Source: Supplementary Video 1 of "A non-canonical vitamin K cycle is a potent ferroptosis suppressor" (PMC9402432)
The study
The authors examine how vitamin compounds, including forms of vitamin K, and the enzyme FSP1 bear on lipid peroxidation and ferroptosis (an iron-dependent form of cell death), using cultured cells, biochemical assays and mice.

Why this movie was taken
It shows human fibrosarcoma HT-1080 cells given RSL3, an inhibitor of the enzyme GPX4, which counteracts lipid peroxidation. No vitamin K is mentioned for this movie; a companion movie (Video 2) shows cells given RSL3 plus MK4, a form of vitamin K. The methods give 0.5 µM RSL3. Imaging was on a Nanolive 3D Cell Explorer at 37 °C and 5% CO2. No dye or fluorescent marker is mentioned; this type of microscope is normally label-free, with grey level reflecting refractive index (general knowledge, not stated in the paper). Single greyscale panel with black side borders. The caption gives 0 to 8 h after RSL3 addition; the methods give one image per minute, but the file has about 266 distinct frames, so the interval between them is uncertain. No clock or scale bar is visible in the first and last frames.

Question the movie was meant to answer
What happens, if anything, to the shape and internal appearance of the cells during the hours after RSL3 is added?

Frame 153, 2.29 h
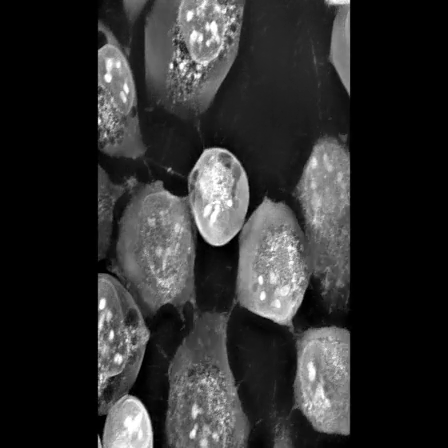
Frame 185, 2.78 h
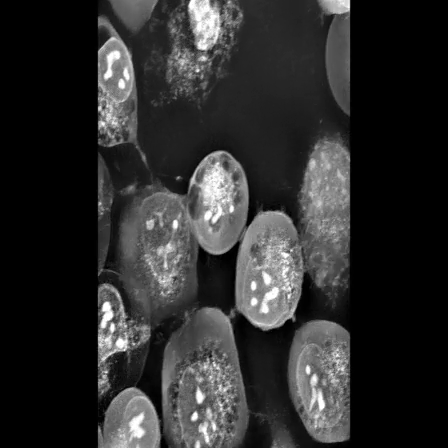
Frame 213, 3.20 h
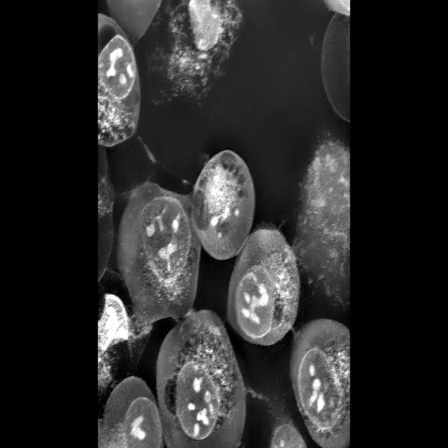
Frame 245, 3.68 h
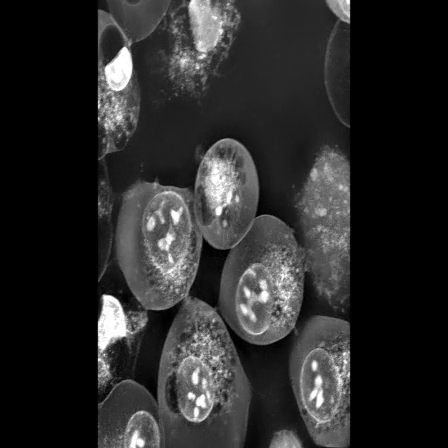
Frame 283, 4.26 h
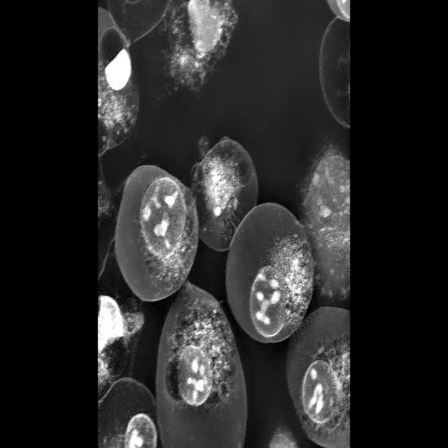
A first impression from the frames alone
A pale bud appears on the membrane about an hour before rupture, on the side where the margin later breaks up. In the close-ups a faint rounded bud sits just outside the upper-left margin from about 2.96 to 3.20 h and becomes clearer by 4.11 h. When the cytoplasm empties near 4.22 h, the margin on that same side becomes irregular, and the bud stays attached to the remains to 8.00 h. Inference: a local detachment of membrane from cortex, or shedding of damaged membrane, may mark a weak spot long before lysis. Whole-cell swelling alone does not predict a fixed early site. The bud could instead be old retraction debris, because a tether had been anchored near there.

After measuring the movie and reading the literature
A swaying membrane bud precedes one cell's rupture
In one of four dying cells looked at closely, a small bud appeared on the edge about 80 minutes before the cell burst and swayed through about four rounds of roughly 9 minutes before settling, but the tests did not show that the cell burst at that spot.

The weak-spot reading did not pass its tests. Of four lysing cells viewed in close-up, one carried a lasting bud before lysis. In that cell, the grey level on the bud's side fell slightly later than at the right and bottom in the first frame of emptying. The margin near the bud did move inward 3-4 px, but the lower right moved as much or more, where a neighbour confuses the edge; a separate bulge formed on the left and the shell later peeled on the upper right. At 0.9 min per frame, without a label, a breach cannot be located. Dye entry, cortex and lipid peroxidation tests cannot be run on this file.

The bud itself is real. It is absent through frame 193, faint at 194 (2.91 h) and distinct by 196-199, while the mirror window on the same cell stays empty. Emptying begins between frames 280 and 281 (4.22 h), a lead of about 1.3 h, and the bud stays on the remains to the end.

Full time resolution shows what stills hid. Between frames 194 and about 240 the bud sways: it brightens, slides along the margin, dims and returns. Brightness peaks at 199, 209, 218 and 230, about 9.3 min apart, with position about a quarter cycle behind. Field sharpness and drift do not follow it. The cycle is not strict: intervals range from 9 to 14 frames, the autocorrelation returns only to 0.27, and a broad spectral scan did not single the bud out. From about frame 245 it stays in view and enlarges.

The simplest reading is an anchored bleb or vesicle moving through the displayed plane. A tether stood at nearly the same angle until about frame 170, so a recoiled remnant, or a bud at its foot, remains a serious rival; so does repeated blebbing in place. No stalk, membrane or cause is shown.

The MK4 movie, sampled in nine frames, showed no such bud but is a weak control. The paper uses the video for rescue only; Fig. 1d shows this cell, perhaps with a trace of the bud at the crop edge. A single swelling bleb before ferroptotic rupture is already known, with similar events in HT-1080 (PMC8167089). What is left as new is the swaying and settling of one bud on one cell, so I score it as a new case of a known kind.

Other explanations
1. Recoiled remnant of the old tether (about 23%). FOR: a tether stood at about 252 degrees in frames 110-170, where the later sweeps end, and its wiggling image was in the same window up to frame 164. AGAINST: nothing is visible for over 20 frames between its loss and the bud, and the bud then enlarges. It could also be the anchor of the favoured explanation.
2. Repeated blebbing in place, or a short rotating bleb wave (about 17%). FOR: sawtooth kymograph, near-disappearance at 223-226. AGAINST: the centroid goes back along the same arc while dim, though at low signal.
3. Debris that landed and stuck (about 7%). FOR: sudden appearance. AGAINST: no approach path seen; it enlarges for over 30 min.
4. Focus, drift or coding artefact (about 3%). AGAINST: no correlation with field sharpness or drift.
5. ESCRT-type shedding: not testable here; the bud is not shed.

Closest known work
NEAREST, PMC8167089 (opened by passages): RSL3- or erastin-treated NIH-3T3 cells round up, form a single swelling bleb, then lose membrane integrity, with similar events in HT-1080; ESCRT-III puncta form during ferroptosis and ESCRT-III delays death. Same: bleb before rupture, same drug and cell line. Left as new: a small bud that sways and then settles before lysis, seen once; the passages read do not describe that.
PMC8960877 (opened by passages): filopodia and pulled tethers rotate and sweep about their base, about 0.02 Hz for one actin shaft. Differs: tens of seconds rather than about 9 min; not dying cells.
PMC11283900 (opened by passages): review of pores, swelling, ESCRT-III and NINJ1 in ferroptosis; no early visible rupture site in those passages.
PMC10778383 (opening only): blebbing inducible in some HT1080 cells. PMC4632591 (opening only): blebs expand and contract repeatedly.
Ten searches found no swaying bud before ferroptotic lysis.

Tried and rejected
Sector timing of cytoplasm loss: edge fit failed where neighbours touch; valid sectors fell nearly together, the bud side slightly late. Spectral map: the bud had the field's highest fraction in a chosen band (0.41), but a wider scan gave 1,091 hits here and 3,222 in the MK4 movie, and the bud was not among the 22 top hits listed, so spectral power is not evidence of a special oscillation. Unidirectional wave: disfavoured by the dim return. Focus and drift: rejected. Three other lysing cells: no long-lived bud; the lower-right cell is cut by the frame edge, and the top cell bulged at its lower tip just before emptying (frames about 158-167), near an attached fibre. Margin plots of three neighbours are confounded by touching cells and are weak negatives.

